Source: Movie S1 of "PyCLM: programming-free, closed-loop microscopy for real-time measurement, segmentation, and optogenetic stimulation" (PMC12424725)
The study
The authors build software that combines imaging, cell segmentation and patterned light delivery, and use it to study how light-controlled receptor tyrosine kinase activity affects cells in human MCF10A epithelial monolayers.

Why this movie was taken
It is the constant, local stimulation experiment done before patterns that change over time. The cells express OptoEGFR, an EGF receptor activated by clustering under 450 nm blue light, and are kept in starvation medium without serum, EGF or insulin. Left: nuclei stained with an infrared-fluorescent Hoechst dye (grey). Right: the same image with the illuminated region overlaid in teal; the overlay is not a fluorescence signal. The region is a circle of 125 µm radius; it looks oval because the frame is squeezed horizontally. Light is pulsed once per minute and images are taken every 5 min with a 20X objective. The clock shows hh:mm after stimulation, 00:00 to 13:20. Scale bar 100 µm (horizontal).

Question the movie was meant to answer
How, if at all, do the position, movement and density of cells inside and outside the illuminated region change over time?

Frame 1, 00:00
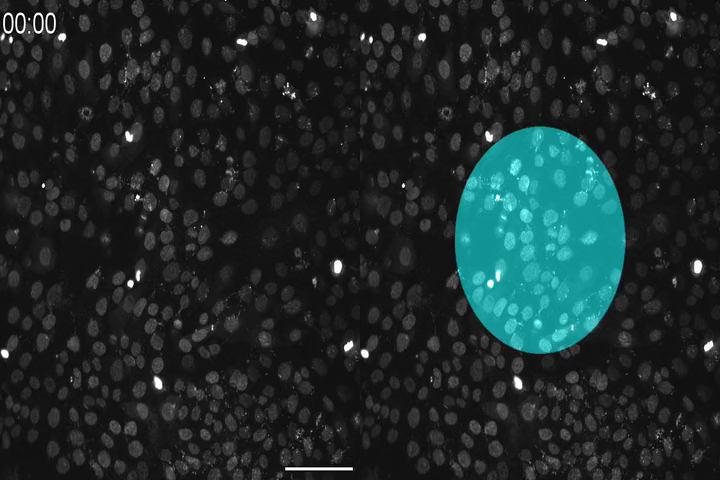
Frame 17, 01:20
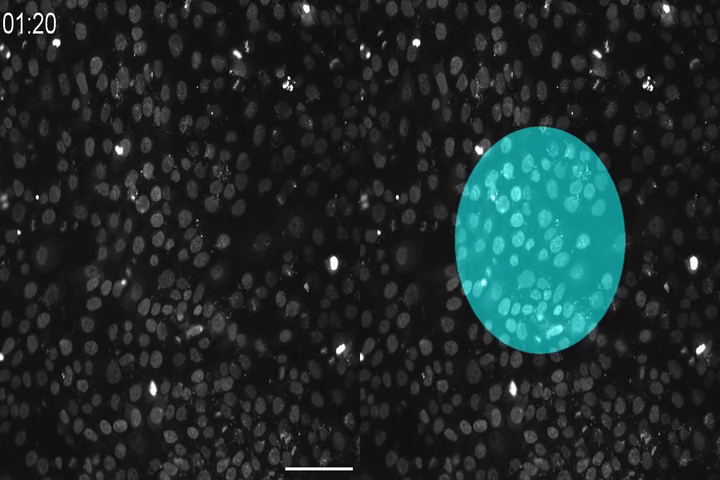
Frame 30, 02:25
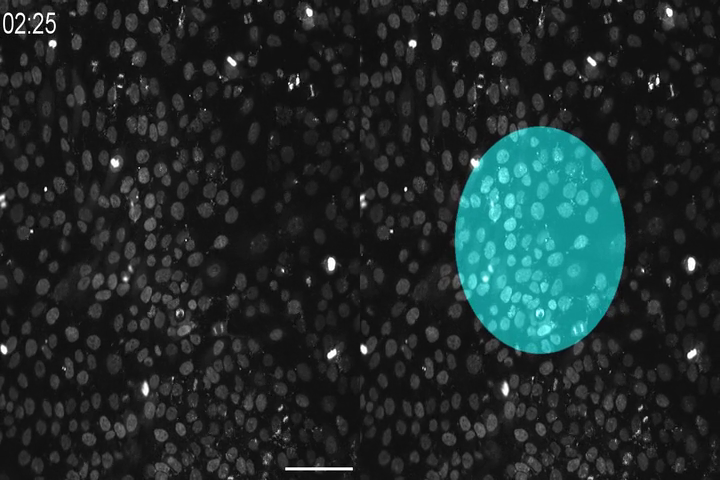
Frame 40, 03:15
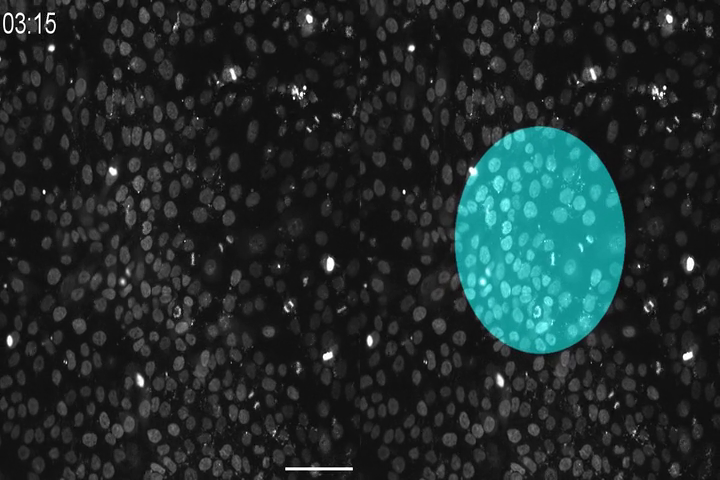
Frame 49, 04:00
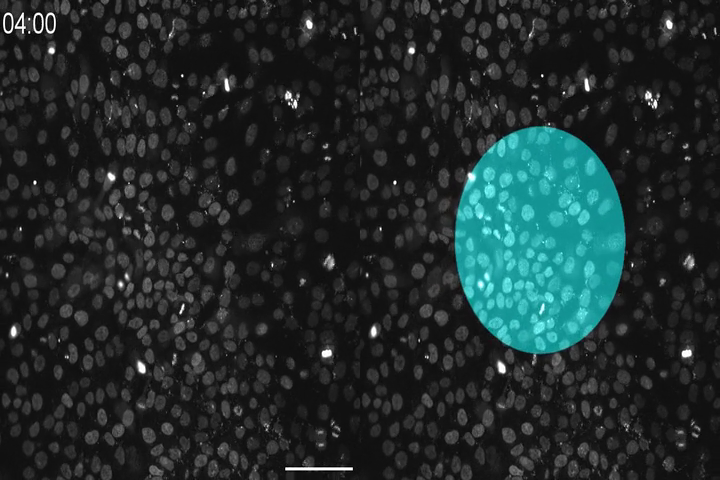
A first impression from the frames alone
Dead bodies blur once they are in the lit sheet, possibly reporting that lit cells grow taller. The frames show a sharp bright body pair in the lower-left disc at 00:00 that is dim and fuzzy by about 01:20 and stays as blurred spots. The body below the disc is sharp until about 04:55, then becomes a diffuse haze from 05:25-05:40 as it crosses into the light, and never recovers. Several bodies outside, such as the large right-hand one, stay sharp for 13 h. Two bodies losing focus inside suggest local height change. Inference: lit cells become columnar, or stack, and lift debris out of the nuclear focal plane. The early blur precedes strong crowding, so a direct shape change driven by receptor activity is possible.

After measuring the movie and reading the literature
Some dead bodies blur when a cell divides
Bright dead-cell remnants in this cell sheet go in and out of focus in the dark as well as in the light, and in four of seven large fades, including the early one in the lit area, the fade coincides with division of a touching cell, so the early blur is not evidence that light makes cells taller.

What cannot be tested comes first: there is no z-stack, membrane marker or second fixed-disc movie, so height and engulfment are not measured. One count also went against a broad version of my explanation: in Movie S2 only about 8 of 26 fading events coincide with division of a touching cell.

The reader was right that bright bodies in the lit area fade and blur. Three of five followed there (the lower-left pair and the body from below) end far dimmer, against none of six dark bodies. The claim that bodies outside stay sharp is wrong: two of six dark bodies dip as deeply and recover, including the large right-hand one. 'Never recovers' fails for the upper-left rim body, which is bright again for the last six hours while still at the lit edge.

The early blur has a visible companion event. The elongated member of the pair touches a nucleus that condenses at frames 12-13, forms a plate at 14-15 and has divided by 17, as the body fades. The same timing is seen for the rim body and for two dark bodies: four of seven large fades in this movie. None of 22 windows without a dip in Movie S2 had a touching cell divide, scored by eye and not blind. Division is not sufficient: two bodies beside dividing nuclei dip only slightly. That rounding carries the body out of the confocal section is inferred.

Three fades lack a dividing partner. The round pair member falls beside its companion's division, the pair falls again at frames 56-62 with a division nearby, and the lower body fades gradually among converging nuclei. Density in the disc doubles and haze rises from 18 to 26 with none outside, so thickening or overlap from crowding is plausible. Digestion, a small disc-only step near frame 56 and light-driven heightening are not excluded for these. A cluster that stays bright in mid-disc speaks against a uniform lift.

The paper uses this experiment for migration only; Fig. 2B and Fig. S1A show tracks and velocities. The nearest paper opened, PMC5505699, covers cell-in-cell formation and host division. What is left as new is small: the timing of blur and return with a neighbour's division in a few bodies, an expected result of mitotic rounding. A z-stack with a membrane marker through one such division would settle it.

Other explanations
1. Direct light-driven cell heightening. For: all 3 lasting fades are in the lit area and haze rises only there. Against: the early blur coincides with a division (n = 1 body); 2 of 6 dark bodies blur as deeply; 1 rim body refocuses while at the lit edge; 1 cluster persists mid-disc. As cause of the early blur about 7%; as a contributor to the lasting fade about 17%. Not excluded.
2. Crowding-driven thickening or overlap. For: density doubles inside, haze 18 -> 26, fuzzy overlapping nuclei; the lower body fades gradually among converging nuclei. Against: no z data, 3 bodies, one movie. About 50% for the lasting fade.
3. Digestion, dye loss or shedding. For: the lower body's wide-aperture signal falls 22302 -> 9020 (clipped at first) and never returns. Against: recovery of others. About 25% for the lasting losses, about 3% for reversible dips.
4. Local focus step or tilt. For: several lit-area bodies fall together near frame 56 and the disc shows a small step. Against: nuclei and an unsaturated dark body show none; onsets differ slightly. About 10%.
5. Ordinary vertical jostling of bodies without any division. For: most S2 dips have no visible division. Against: timing in 4 of 7 S1 fades. About 15% for the early blur.
6. Tracker or compression artefact. Excluded for S1 cases by raw crops.

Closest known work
PMC5505699 (opened, passages read), Mitosis can drive cell cannibalism through entosis. Same: cell-in-cell bodies in human epithelial culture; internalised cells mostly die and the outer cell is prone to division failure (citing earlier work). Differs: it concerns how bodies form and how hosts divide, not bodies leaving and re-entering focus; no light stimulus. Left as new: only the timing of blur and return with a touching cell's division, in a few bodies.
Abstract only, not opened: PMC9816111 (cell-in-cell nuclei in dividing cells of Pals1-mutant mouse brain; differs in tissue and question); PMC11390485 (epithelial stem cells digest apoptotic neighbours; no host mitosis); PMC8473723 (light-activated FGF receptor promotes migration; no height or debris).
No result found described height change read from debris, or inclusion defocus in host mitosis; the search covers titles and abstracts only.

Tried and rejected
Division as the main cause of all blurring: rejected after counting, about 8 of 26 S2 dips. Global focus loss: nuclear sharpness stable. Sudden field-wide change at frame 56: none, only a small disc step. Degradation as a general cause: rejected by recovery of four bodies. Automatic dips in S2 and S4 include tracker swaps, duplicates and frame-edge cases, so the counts are approximate and by eye. S4 control rows that fell on the clock were discarded. S5 not usable.

